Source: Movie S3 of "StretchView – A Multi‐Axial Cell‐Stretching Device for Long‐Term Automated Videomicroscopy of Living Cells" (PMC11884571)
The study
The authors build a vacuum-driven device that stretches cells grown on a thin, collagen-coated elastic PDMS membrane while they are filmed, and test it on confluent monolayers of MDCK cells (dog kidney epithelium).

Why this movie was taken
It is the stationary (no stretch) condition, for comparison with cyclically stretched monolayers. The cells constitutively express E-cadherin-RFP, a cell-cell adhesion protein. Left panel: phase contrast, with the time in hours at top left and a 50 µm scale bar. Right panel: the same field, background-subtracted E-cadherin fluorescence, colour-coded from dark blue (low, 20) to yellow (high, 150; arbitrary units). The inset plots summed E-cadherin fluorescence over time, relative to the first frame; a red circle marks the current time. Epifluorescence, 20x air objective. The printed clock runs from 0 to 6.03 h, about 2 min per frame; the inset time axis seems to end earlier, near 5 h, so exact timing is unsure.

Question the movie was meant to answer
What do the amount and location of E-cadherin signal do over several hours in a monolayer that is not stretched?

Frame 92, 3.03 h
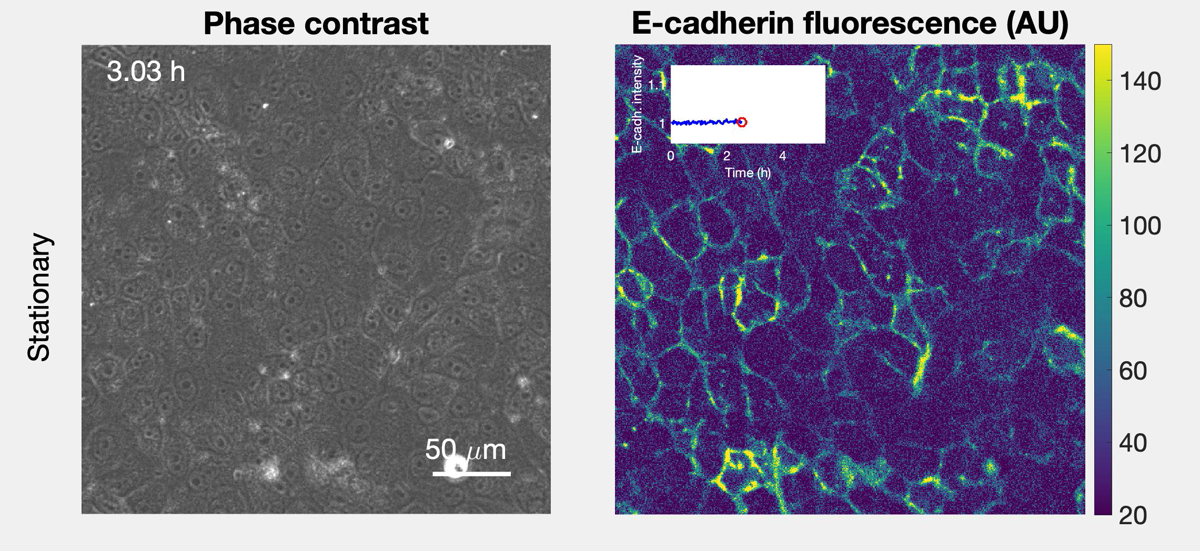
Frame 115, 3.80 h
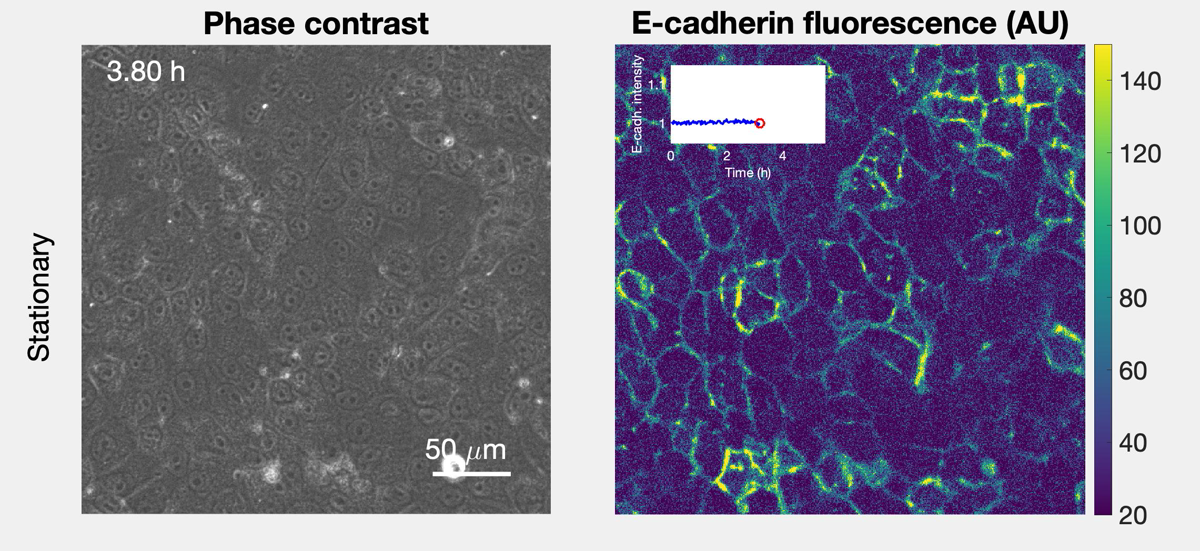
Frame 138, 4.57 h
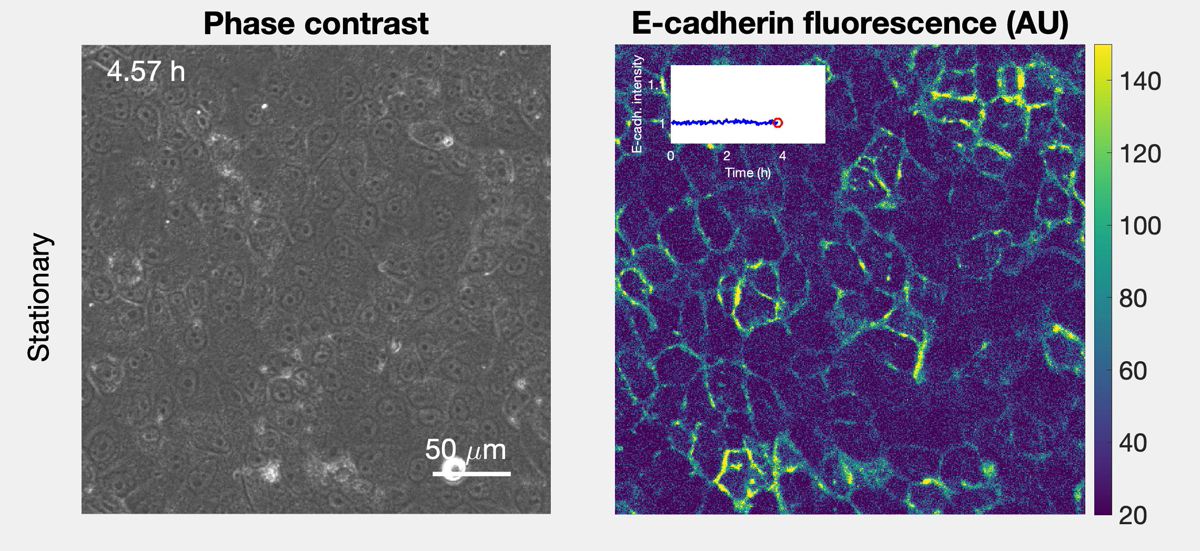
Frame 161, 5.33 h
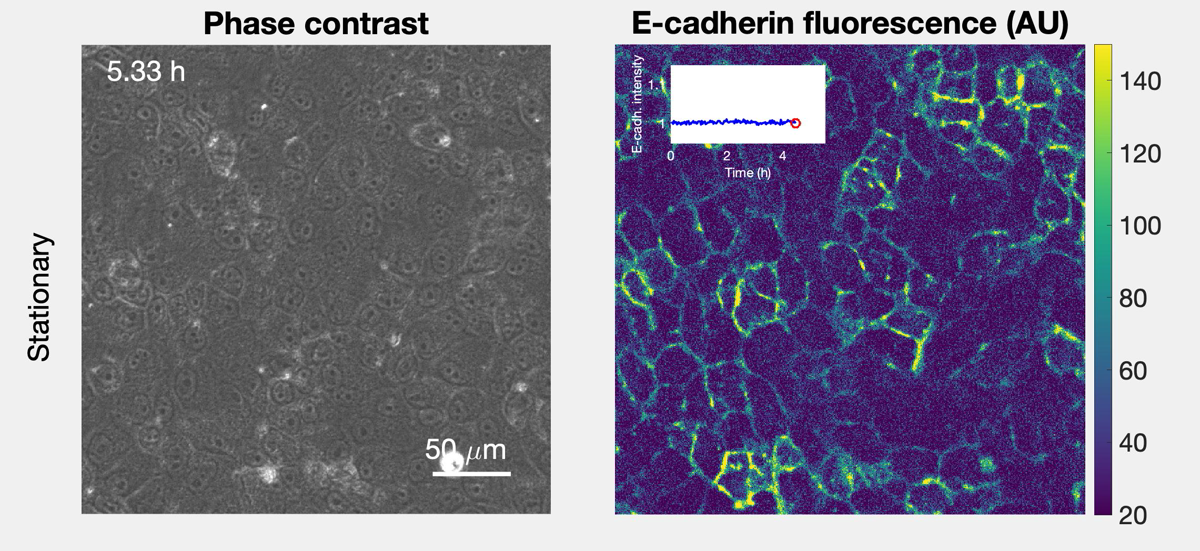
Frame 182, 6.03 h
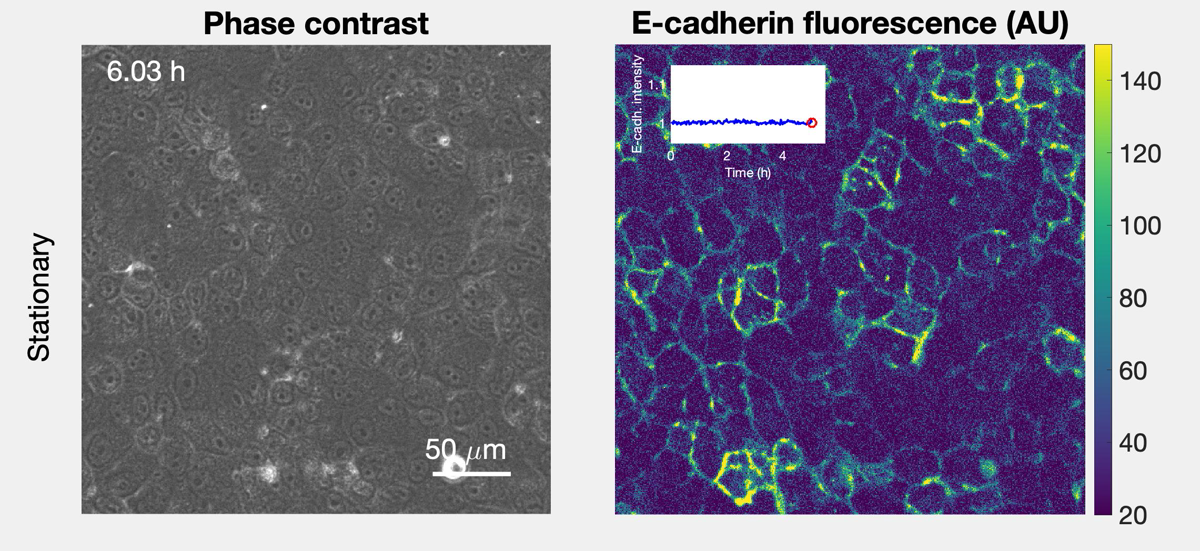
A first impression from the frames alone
Two opposite neighbour junctions follow the cleavage furrow inward and become very bright at their tips. Seen: as the cell pinches, the ring cell's wall bends inward from one side and the contact opposite bends from the other. Each becomes short and intense, and they approach to about 6 µm by the last frame with no visible gap. Established: epithelial junctions stay coupled to the contractile ring, and neighbours can reinforce the junction around a dividing cell. Inference: E-cadherin is recruited or compacted where the furrow pulls. If the neighbours meet, the daughters would be separated instead of sharing a new contact. The movie ends before that is settled. Membrane stacked in the light path could give the same brightness.

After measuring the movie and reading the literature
Dividing cell drags neighbour contacts inward, briefly brightening them
In one dividing kidney cell, the contacts with neighbours on both sides moved inward as the cell pinched and looked brighter there for a while, but the movie cannot show that extra adhesion protein was brought in, and the one other division examined lacked the bright tips.

What cannot be tested comes first. There is no membrane marker, no contractile-ring label and no unclipped data, and the movie stops before the final contact forms. Recruitment of E-cadherin and separation of the daughters therefore stay open. The bright tips were present in 1 of 2 divisions examined: this one, but not the one in Movie S4.

What is seen: late in this unstretched movie a rounded mitotic cell at the left edge divides. From frame 164 the wall of the adjoining ring cell bows inward and the contact on the opposite side swings in and brightens; phase contrast shows cleavage by frames 168-170. The edge-to-edge gap between bright tips falls from 17 to 6 µm in 12 min and to about 2 µm at the end, or 4.3 µm between tip centres. Drift is at most 0.2 px, with no splices.

Parts of the first description fail. The ring cell's contact does not shorten; it stretches from 19 to 34 µm, its total staying 5-23% above baseline, so its density falls 40%, and its tip fades from 145 to 98. The gap is as dark as surrounding cells until frame 174 and fills only weakly by 180-182.

The opposite contact gains about 30% for 4-6 min along a hand-drawn path. Clipping makes this a lower limit; daughter haze and 20-30% wander in control measures make it insecure. A box around it peaks later, at frame 175, and the ring-cell box was already raised before the furrow formed.

The simplest reading is that neighbour junctions are attached to the furrow and dragged in, gathering and tilting E-cadherin-bearing membrane. The drag is strongly supported for this cell; the cause of the brightness is inference. The S4 result counts against brightness being automatic at any furrow. Its daughters share an E-cadherin wall, which makes a daughter-owned contact the likelier outcome here without proving it.

In what was read, the source paper says only that stationary E-cadherin is at steady state. Figure 6 stops at 4.17 h in its panels and near 5 h in its plot; Figure 5 and the supplementary figure images were not opened. The nearest paper opened is a review describing junction ingression with E-cadherin dilution in the fly and junction stabilisation in the frog. A frog sensor study found no significant change in cadherin tension at the deforming junction. The two primary papers could not be opened. What remains is one MDCK example of known behaviour.

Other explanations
For the brightness:
1. E-cadherin recruited or stabilised at the furrow (about 0.3). For: A's transient +30% despite clipping; Xenopus precedent as summarised in PMC6259594. Against: B's density falls 40%; control measures wander 20-30%; A's box does not peak with the furrow; no bright tips in the S4 division. Untested without a membrane marker.
2. Focus change, daughter haze or rounding-cell optics as sole cause (about 0.1). For: strong phase halo there at f168-182; epifluorescence. Against: nearby bright blob and field mean steady; the bright segment moves with the furrow. May contribute.

For the final contact (separate question):
3. Neighbours meet and separate the daughters (about 0.15). For: tips about 4 µm apart, weak signal between them at f180-182. Against: gap at dark level until f174; never closed; a new daughter-daughter wall would look the same; S4 daughters share a wall. Untested, as the movie ends.

4. Splice or drift: excluded. The display ceiling does limit quantification.

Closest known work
Nearest opened: PMC6259594, a cytokinesis review. Same: junctions between a dividing cell and its neighbours move in with the furrow. It summarises Pinheiro 2017 (fly notum: elongating ingressing junctions dilute E-cadherin, neighbours then accumulate myosin II) and Higashi 2016 (Xenopus: junctions stabilised at the furrow, vinculin recruited). B's elongation and density loss resemble the first; furrow brightness loosely resembles the second. Differs: other organisms, molecular markers. What is left as new: one MDCK example with unequal behaviour of the two contacts, not a new phenomenon.
PMC5361196 (opened): Xenopus cadherin tension sensor; no significant change in tension where the furrow stretches the membrane. Measures force, not amount; it weighs against assuming tension-driven recruitment.
PMC5357043 (opened): lateral-membrane review; mentions cytokinesis but the passages returned contain no furrow junction data.
PMC5884674 (Higashi) and PMC6143170 (Pinheiro): tried, not in the open collection; known only through the review.
PMC13215057 (abstract only): E-cadherin at the cleavage furrow in hepatocytes; different cell type and question.

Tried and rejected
Fixed boxes: baseline noise 13-28% in the event boxes and timing that did not match the furrow, so per-frame hand paths were used; these were drawn once, unblinded. Fixed path on a control wall: failed later because the wall moved. A second round cell in S4 did not divide by f136. No second mitosis noticed in three sampled phase frames of the main movie, not an exhaustive search. Nine paper searches surfaced no MDCK report of E-cadherin gain in neighbours' furrow contacts; the search covers only titles and abstracts of open papers.

